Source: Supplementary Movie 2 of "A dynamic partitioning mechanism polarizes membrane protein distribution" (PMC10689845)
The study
The authors use live-cell imaging, mainly in Dictyostelium, to ask how different classes of plasma membrane proteins are distributed over the membrane while signalling and cytoskeletal activity changes across it.

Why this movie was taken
It is part of the first survey of lipid-anchored proteins. It films the substrate-attached (ventral) surface of a Dictyostelium cell; for ventral imaging the authors used giant cells made by electrofusion. The cell co-expresses KikGR-Gβ, reporting the G-protein βγ subunit (held on the membrane by a lipid group on Gγ), and PHcrac-mCherry, a sensor for the lipid PIP3, used as a marker of membrane where the signalling network is active. The host strain (wild-type AX2 or Gβ-null) is not stated for this movie, and no drug is mentioned. Left panel: Gβγ; middle: PIP3 (both inverted grey, darker means more signal); right: merge, Gβγ green, PIP3 magenta. Frames are 7 s apart, 00:00 to 05:43 (mm:ss). Scale bar 10 µm.

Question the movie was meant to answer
How is Gβγ distributed over the ventral membrane relative to PIP3, and does this change over time?

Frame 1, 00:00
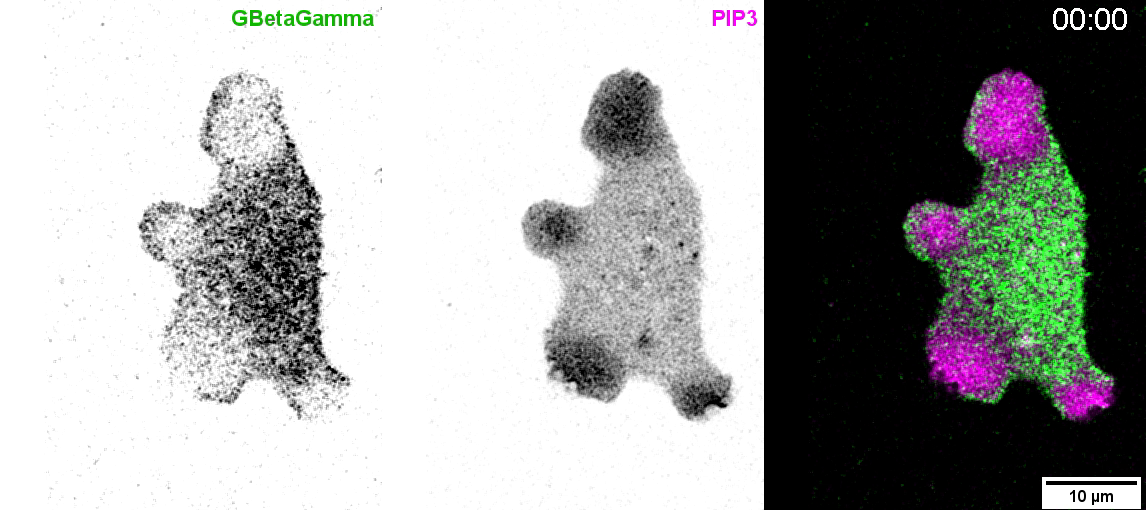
The ventral membrane of this giant Dictyostelium cell is split into two states, with Gβγ and PIP3 occupying largely complementary territories. PI3-kinase makes PIP3 where the Ras-centred signalling network fires, and PTEN removes it elsewhere. In Dictyostelium, PIP3-rich membrane is generally where branched actin pushes out protrusions, while the remaining "back-state" membrane is quieter. PHcrac-mCherry shuttles from the cytosol to PIP3, so the weaker, even signal over the cell body is probably mostly unbound sensor. Gβγ works differently: it relays receptor signals and is held on the inner leaflet by the lipid on Gγ, so a simple membrane anchor might be expected to spread evenly.

It is not even here. Four lobes around the periphery carry PIP3, and Gβγ is sparse in each but dense across the body between them. The match is not perfect: in the small side lobe, PIP3 is concentrated centrally while Gβγ persists around the outer rim, and Gβγ also thins beyond the PIP3-rich part of the large rear-side lobe, possibly where activity recently passed. Small PIP3 spots in the body may be endocytic structures.

One frame cannot show whether Gβγ leaves as PIP3 arrives, or how. The test is whether its depleted zones follow PIP3 as the patches move, appear and fade.

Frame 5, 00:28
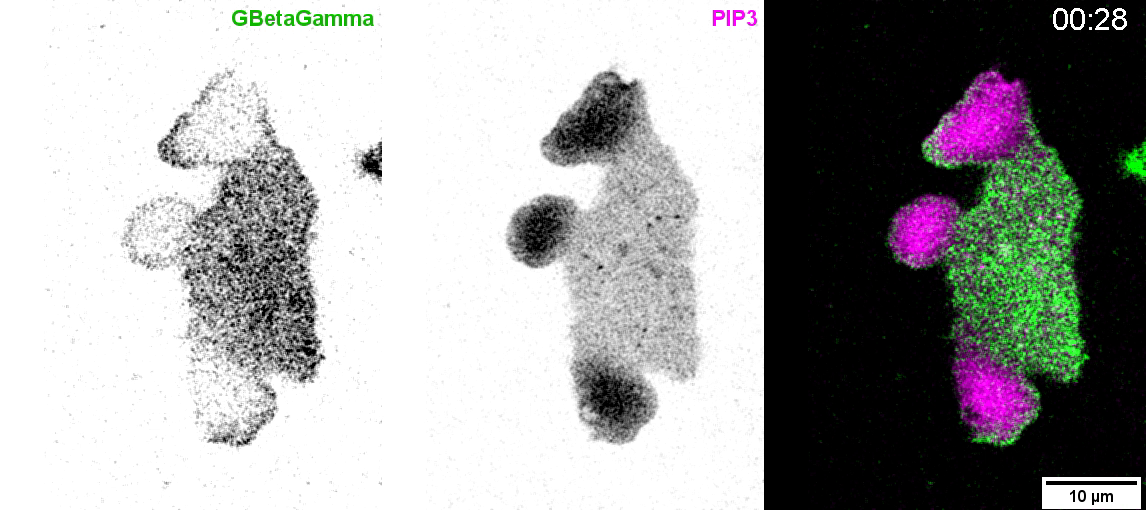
Gβγ now passes the test set at the start: its depleted zones change along with local signalling state. In the rear corner lobe, the front state collapses. PIP3 shrinks to the tip by 00:14 and is gone by 00:21, probably because PTEN outpaces PI3-kinase. The lobe retracts and Gβγ reoccupies the remaining corner. In the side lobe the opposite happens: PIP3 intensifies and spreads from the centre across nearly the whole lobe, while Gβγ, relative to the body, drops step by step with it to a thin, sparse rim. The other rear lobe pushes outward with PIP3, carrying its Gβγ-poor zone along.

On the flank just behind that rear lobe, PIP3 is already at body level by 00:07 while Gβγ is only about a quarter as dense as in the body; it roughly doubles by 00:28 and is still incomplete. The whole cell dims in both markers at 00:07, so only this comparison with the body is safe. It supports the earlier guess of recently passed activity, and suggests that Gβγ recovery lags PIP3 loss. Sideways diffusion with weaker retention in active membrane could explain this, as could exchange with the cytosol; these frames cannot separate them.

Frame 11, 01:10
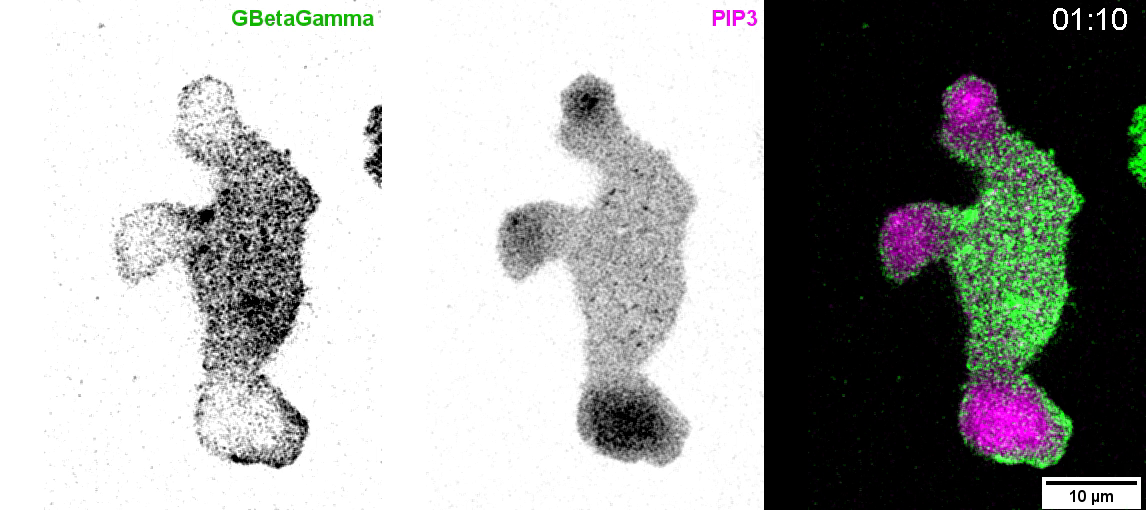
The three remaining fronts are now out of step, which shows how Gβγ follows signalling in time. In the front lobe, PIP3 withdraws from the side-facing corner, where Gβγ lines the edge, and the corner pulls in raggedly from 00:49. By 01:10 a narrow lobe is left with PIP3 strongest at its tip. The side lobe stays PIP3-rich and extends until about 00:56, then its PIP3 fades markedly by 01:10. Gβγ remains sparse across most of it, filling densely only at the neck. This is not yet a clean test of delayed return, because the lobe still averages over a third of the front-level PIP3 excess. Refilling from the body side fits lateral diffusion, but does not exclude cytosolic exchange.

The rear lobe stays active and spreads sideways after 00:56. Its advancing rim is PIP3-poor and Gβγ-rich, so protrusion alone does not clear Gβγ. Probably this membrane has not yet switched fully to the front state, although edge folding could add signal. The adjacent corner of the body has retracted, and the Gβγ-rich body narrows, probably through back-state actomyosin contraction, which is not labelled here.

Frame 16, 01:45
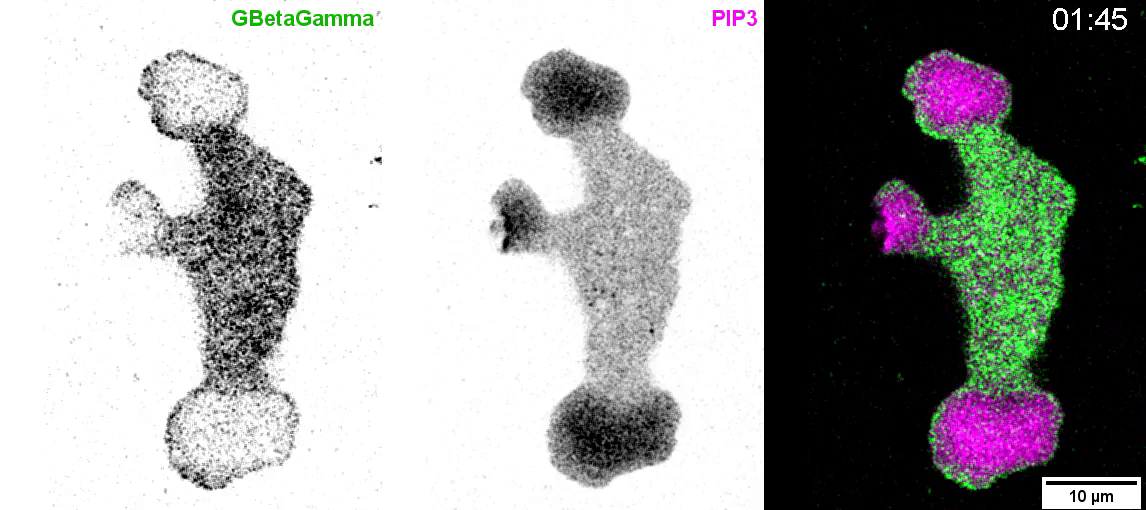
The signalling network re-fires in two lobes that looked to be weakening, and Gβγ is again excluded where PIP3 spreads. In the front lobe, the PIP3 core first sits behind a PIP3-poor, Gβγ-speckled tip as the lobe elongates. From 01:31 PIP3 spreads through the lobe as it broadens, and Gβγ thins to a rim. Meanwhile Gβγ fills the neck, where PIP3 has withdrawn, leaving a sharp boundary between the two states by 01:45.

The side lobe first shrinks, from about 47 µm² at 01:10 to 36 µm² at 01:24. Its PIP3 is lowest at 01:17 and then rises, and the lobe regrows to about 48 µm² by 01:45, so here re-firing and renewed spreading go together. Gβγ stays near a quarter of body density through the dip. By 01:45 a ragged outer edge is intensely PIP3-rich but Gβγ-poor; folding alone should raise both signals.

The rear lobe's Gβγ-rich, PIP3-poor corner briefly extends, then withdraws by 01:31 rather than visibly converting to front state, as I had guessed it might. The PIP3-rich remainder then widens, probably driven by branched actin.

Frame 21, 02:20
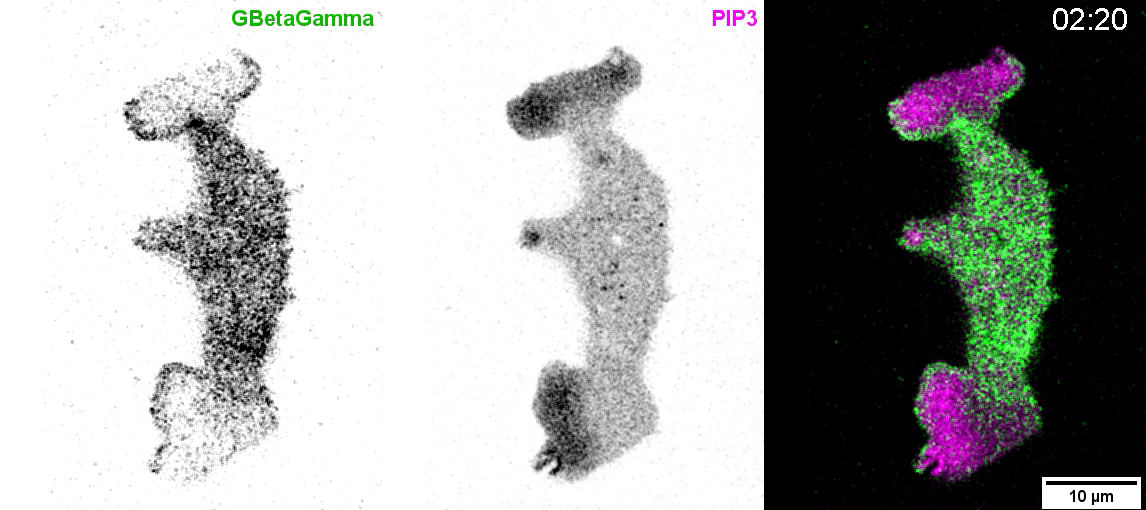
Signalling shuts off in stages across the rear lobe, giving the clearest evidence yet that Gβγ return lags PIP3 loss. PIP3 fades first beside the neck, leaving by 01:59 a zone low in both signals, and then across the body-flank half. By 02:13 that half has PIP3 near body level, yet Gβγ is still sparse; by 02:20 Gβγ is thickening from the neck outward, while the far corner stays sparse. PIP3 loss is therefore not enough for immediate return. Lateral diffusion from the body, or slow loss of whatever excludes Gβγ, probably sets the delay. The other half stays PIP3-rich and becomes ragged at its tip.

The side lobe's PIP3 drops sharply by 01:59, then Gβγ refills it as it shrinks, except around a small PIP3 spot at the tip. The front lobe stretches sideways after 02:06, and PIP3 weakens between two stronger ends, suggesting one front is splitting. Gβγ remains sparse between them, as a lag predicts.

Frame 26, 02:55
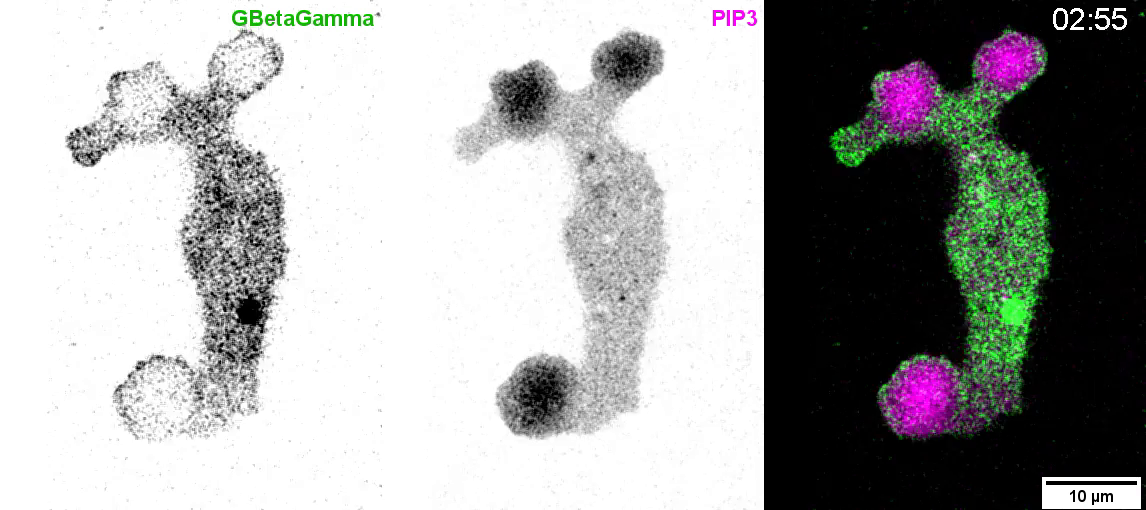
One front has become two, and Gβγ fills the membrane between them. PIP3 in the front lobe's bridge falls to near body level by 02:27, when Gβγ there is still about half as dense as in the body, then Gβγ thickens through 02:48, again trailing PIP3 loss. The signalling network probably breaks up this way because its fronts reinforce themselves locally while inhibition spreads between them.

The daughter front nearer the side lobe is more informative. PIP3 withdraws from its outer tip, Gβγ becomes dense there by 02:34, and the tip draws out into a thin arm beyond the Gβγ-poor core. Refilling simply inward from the body does not explain this; Gβγ could spread along the rim or unseen dorsal membrane, or exchange with the cytosol.

The side lobe is absorbed as its last PIP3 spot disappears. PIP3 in the rear lobe condenses into a rounded front, while Gβγ partly refills its shrinking quiet half. A compact Gβγ spot stands out from 02:34, where Gβγ was already denser at 02:27. It lacks matching PIP3 and may be an internal compartment.

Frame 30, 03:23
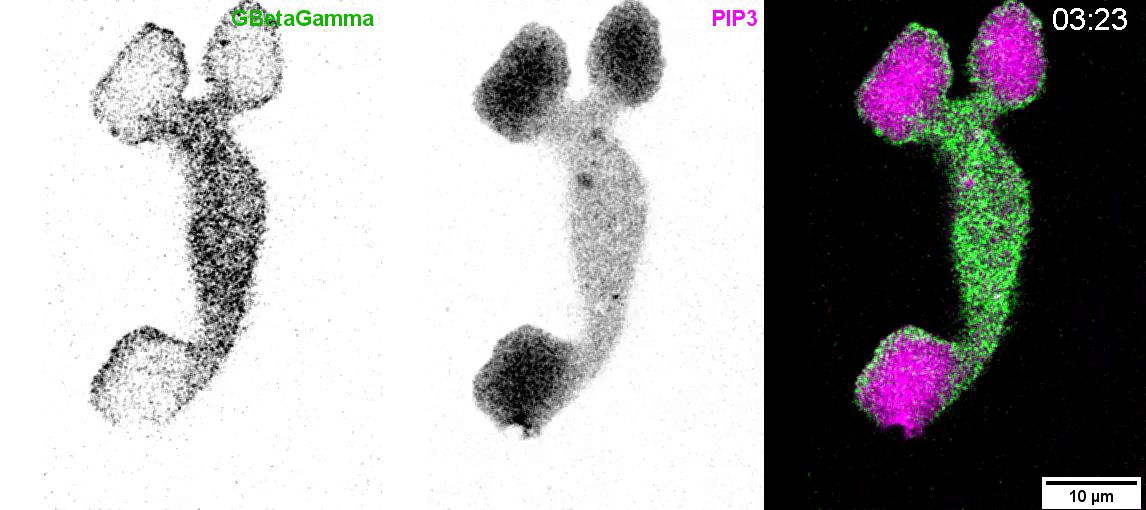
The cell's three surviving fronts now strengthen together, each consolidating PIP3 into a broad territory that holds little Gβγ. Both front daughters enlarge with PIP3 across most of their area, while Gβγ stays dense up to their necks. Neither suppresses the other, so any inhibition between them is too weak or too local at this separation to extinguish one.

The Gβγ-rich arm beyond the side-facing daughter shortens to a stub by 03:02 and is absorbed by 03:09, after which PIP3 fills that side of the lobe. The rear lobe's quiet half is also drawn in, and the body narrows, probably as contraction and the pull of opposing fronts stretch it.

Gβγ still lines much of each front's edge, but not the rear lobe's ragged PIP3-rich tip, so the rim is not a simple edge effect. The compact Gβγ spot loosens by 03:09 and is essentially gone by 03:16; a compartment leaving the ventral surface or dispersing could explain this.

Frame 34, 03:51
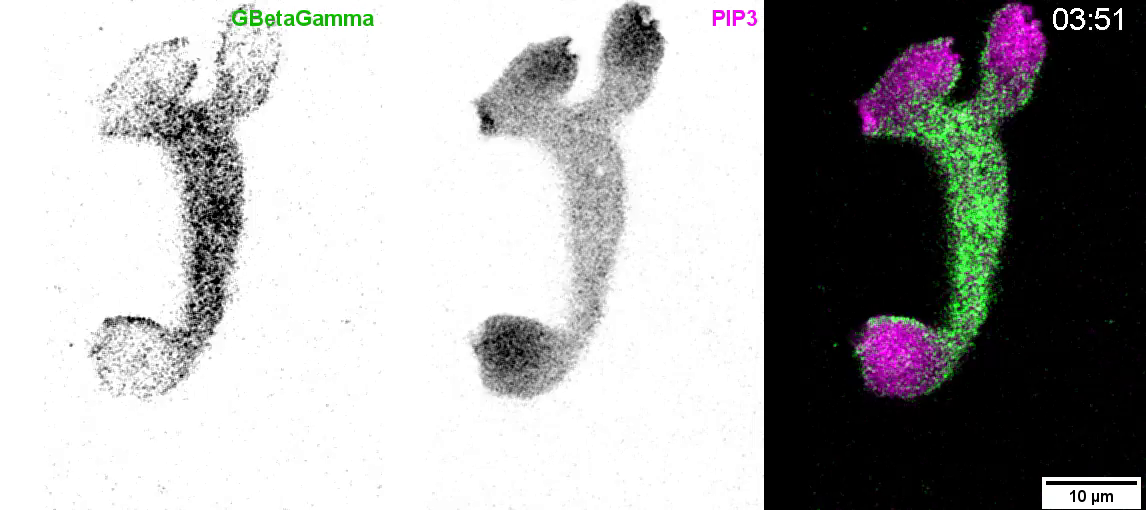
The signalling network now winds down in all three fronts within about half a minute of their joint strengthening. PIP3 falls across each lobe while the body signal does not, which argues against simple bleaching. The near-synchrony suggests a cell-wide influence, perhaps delayed inhibition or a shared limiting component, though coincidence remains possible. The cell's contact area shrinks with it, from about 530 to 420 µm², close to the PIP3-rich area that is lost, so the fronts also give up ground.

PIP3 withdraws from the necks outward in the two front daughters. The side-facing one keeps two remnants, at its inner tip and outer corner, and the other keeps a ragged tip. Gβγ thickens from both necks, but stays sparse between the remnants even where PIP3 is near body level, so its return again trails. The rear lobe loses its intense PIP3 tip by 03:44 and rounds up smaller; its dimming outer part is still Gβγ-poor.

That ragged tip then withdrew by about 4 µm rather than advancing. Intense PIP3 at such an edge therefore need not mark active protrusion; it may be a last remnant of the front state on retracting membrane.

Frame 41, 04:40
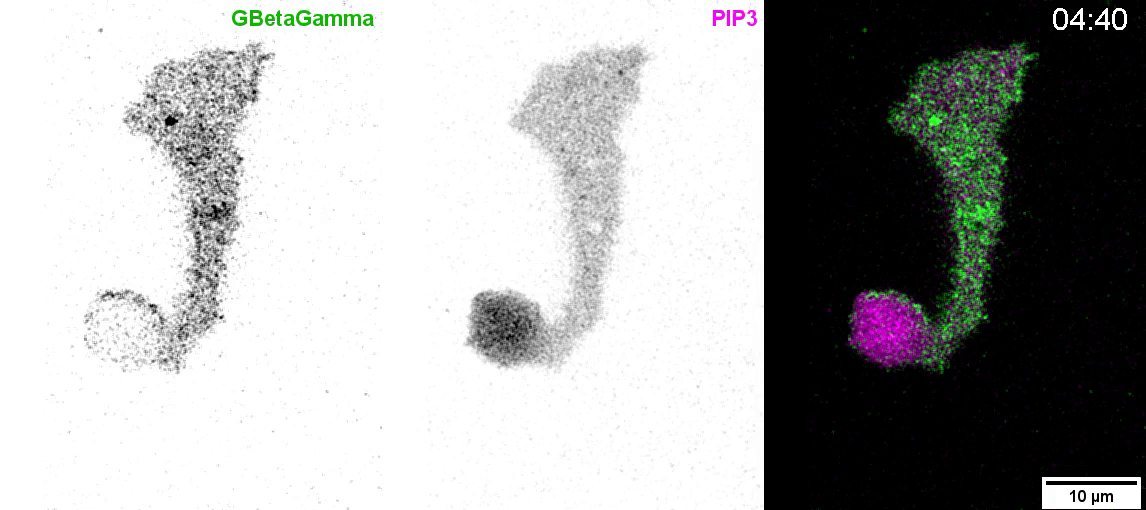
The cell drops from three signalling fronts to one, and Gβγ spreads back through the membrane the others gave up. In the side-facing front daughter, the outer-corner PIP3 remnant fades by 04:05 and the inner tip by 04:12. Gβγ toward that tip is then only about half as dense as in the body, about 60% at 04:26 and 80% at 04:40, again trailing PIP3. The other daughter's PIP3 forms a small hollow ring at 04:12, shrinks to a spot by 04:26 and is nearly gone by 04:33; this might be a closing macropinocytic cup.

The cleft between the two lobes then fills with Gβγ-bearing, PIP3-poor membrane, so contact can spread locally without a detectable front, even as total contact area falls to about 320 µm².

The rear front stays Gβγ-poor inside, with Gβγ along its rim. Its PIP3 area also shrinks, from about 41 to 22 µm² by 04:33, but it is not extinguished and is regrowing by 04:40. After 04:05 Gβγ and PHcrac dim together in the body, and Gβγ dims inside the front too, so focus or illumination probably explains much of this, not just Gβγ moving into the lobes. A compact, PIP3-poor Gβγ spot again appears, at 04:33.

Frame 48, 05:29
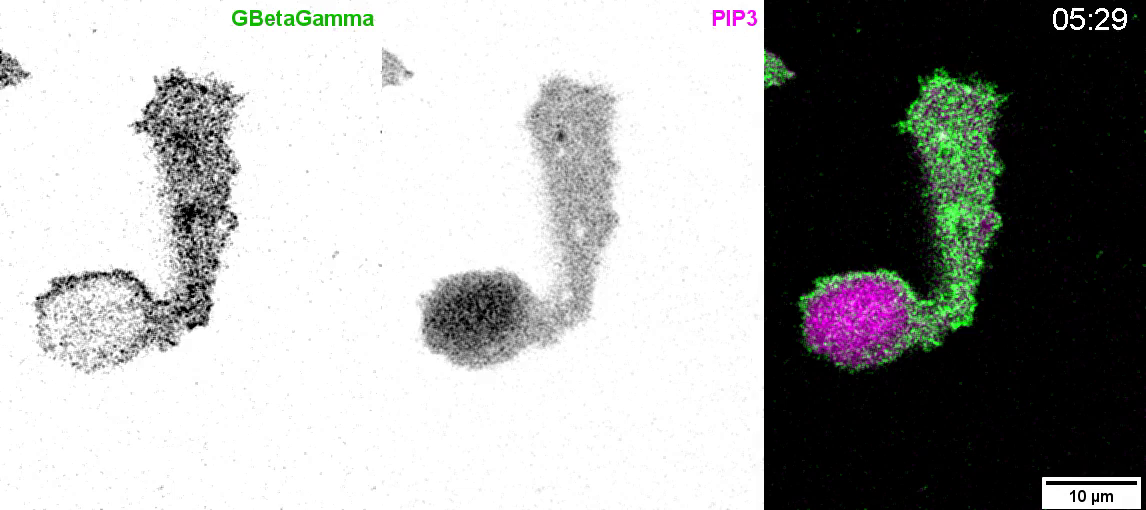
The cell settles into a single axis: the old rear lobe is now its only front, and the end that held the two front daughters behaves as a tail. The front broadens from about 30 to 67 µm² of PIP3-rich, Gβγ-poor membrane and its outer edge advances by roughly 5 µm, whereas the opposite end narrows and draws in by nearly 3 µm, leaving short spikes, probably through back-state contraction.

Gβγ signal rises along the body, but PHcrac rises there with it, by about a third, and Gβγ signal also rises inside the front. A better-focused or more closely attached ventral surface would raise both markers, so this rise is not evidence that Gβγ is being concentrated into the back state. The recovery does argue against bleaching as the main cause of the earlier dimming.

The front briefly extends a PIP3-weak, Gβγ-bearing corner at 05:08, largely withdrawn by 05:22. Gβγ thickens along only part of the front's rim, again not a uniform edge effect. Tiny PIP3 spots at the tail end, clearest from 04:47 to 05:08, fade without starting a new front; they may be endocytic.

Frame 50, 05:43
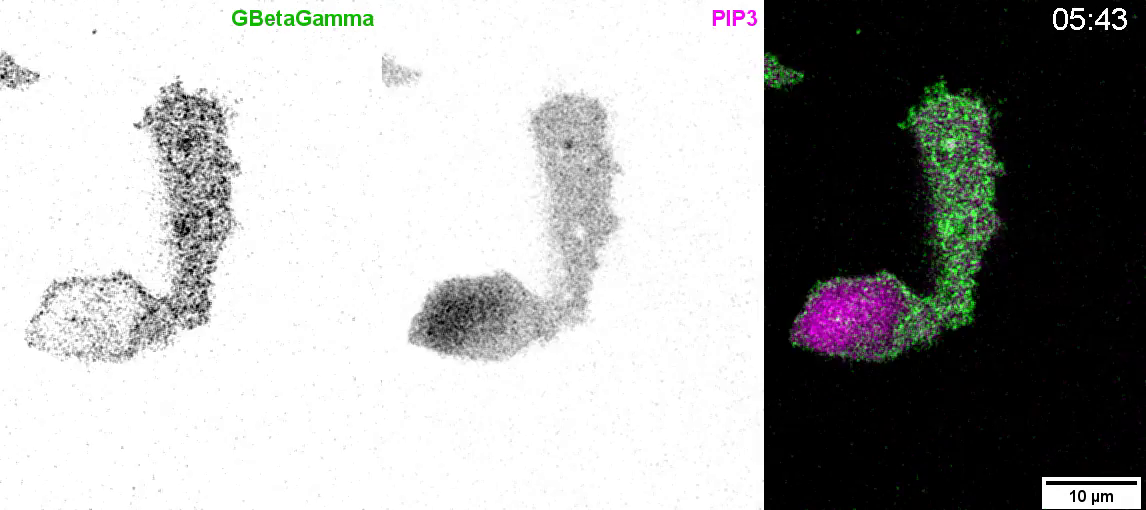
The remaining front now biases its signalling toward its outer end, and the cell advances that way. PIP3 withdraws from the neck side and concentrates in the outer part as the lobe draws out into a tapered tip. Gβγ is still sparse over most of the lobe, including membrane where PIP3 has fallen, and is denser only near the neck, as its lagging return predicts. The opposite end retracts, leaving short Gβγ-bearing spikes with little PHcrac. These are probably retraction fibres, whose membrane holds anchored Gβγ but whose thin volume holds little cytosolic sensor.

Gβγ dims over the body and front rim after 05:29, but PHcrac in the body dims with it, and both markers also dim in the neighbouring cell. Focus or illumination therefore probably contributes, and the fall need not mean that Gβγ leaves the membrane.

Across the movie, Gβγ is dynamically depleted from PIP3-rich membrane and returns with a delay, although PIP3-poor rims and protrusions can retain it. The movie shows this correlation but not what excludes Gβγ.

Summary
The ventral membrane of this giant Dictyostelium cell switches locally between a PIP3-rich front state and a quieter back state, and Gβγ redistributes with it. From other work, PI3-kinase makes PIP3 where Ras signalling fires, PTEN removes it [PMC6432713], and branched actin usually pushes out the active regions. At 00:00 four PIP3-rich lobes hold little Gβγ, while the body between them is dense with it. One lobe shuts off by 00:21 and Gβγ refills its remnant. Three fronts persist; the side lobe's PIP3 dips and re-fires, with the lobe shrinking and regrowing, before it is absorbed by 02:55. The front lobe's PIP3 splits in two from about 02:06, and Gβγ fills the bridge by 02:48. All three fronts strengthen by 03:23, then weaken by 03:51 as the contact area shrinks by a fifth. Both front daughters lose PIP3 by about 04:33 and largely regain Gβγ by 04:40, leaving one front. The cell then elongates along a single axis, its opposite end retracting, probably by actomyosin contraction.

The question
Gβγ is unevenly spread: dense where PIP3 is low and depleted where PIP3 is high, and the pattern changes as the patches move. The movie answers both parts of the question clearly for this one cell. Complementarity is plain at 00:00, 01:45, 02:55 and 04:40. Depletion accompanies PIP3 spread at 00:07–00:28 and 01:31–01:45; return follows PIP3 loss at 01:59–02:20, 02:27–02:48 and 04:12–04:40. In the study's companion movie the receptor cAR1 is only about 10% weaker where PIP3 is high, so poor membrane contact is unlikely to explain the Gβγ pattern. The match is imperfect, because Gβγ lines many front rims and lags in returning. Whole-cell changes in Gβγ brightness, as at 00:07 and after 04:05, are shared with PHcrac and should not be read as Gβγ dynamics. The movie does not show whether PIP3 causes the exclusion, or whether Gβγ moves by diffusion or cytosolic exchange.

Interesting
1. Loss and return of Gβγ differ in speed. Gβγ falls in step with rising PIP3 within the 7 s frame interval, but where half-recovery could be followed it came about 10–40 s after PIP3 half-loss (median about 25 s), and many places retracted or re-fired first. Diffusion time or a slowly decaying exclusion factor could set this delay. I am confident of the lag, not its cause. Photoconverting KikGR-Gβ in the body and tracking it into a fading patch would test lateral entry; PI3-kinase inhibition would test whether PIP3 is required for exclusion.

2. Some protrusions carry Gβγ but little PIP3, such as the arm at 02:34–02:55, so extension alone may not clear Gβγ. I am moderately confident for the arm, less so for thin rims, since cAR1 also looks brighter at cell edges and edge geometry could add signal. A uniform membrane dye plus an F-actin marker would help separate these.

3. Three fronts strengthen and then weaken nearly together (03:23–03:51), but only one persists. They might share a limiting component or an inhibitor. Confidence is low from one cell. Locally activating Ras in one front, while measuring PIP3 in the others across many cells, would test coupling.

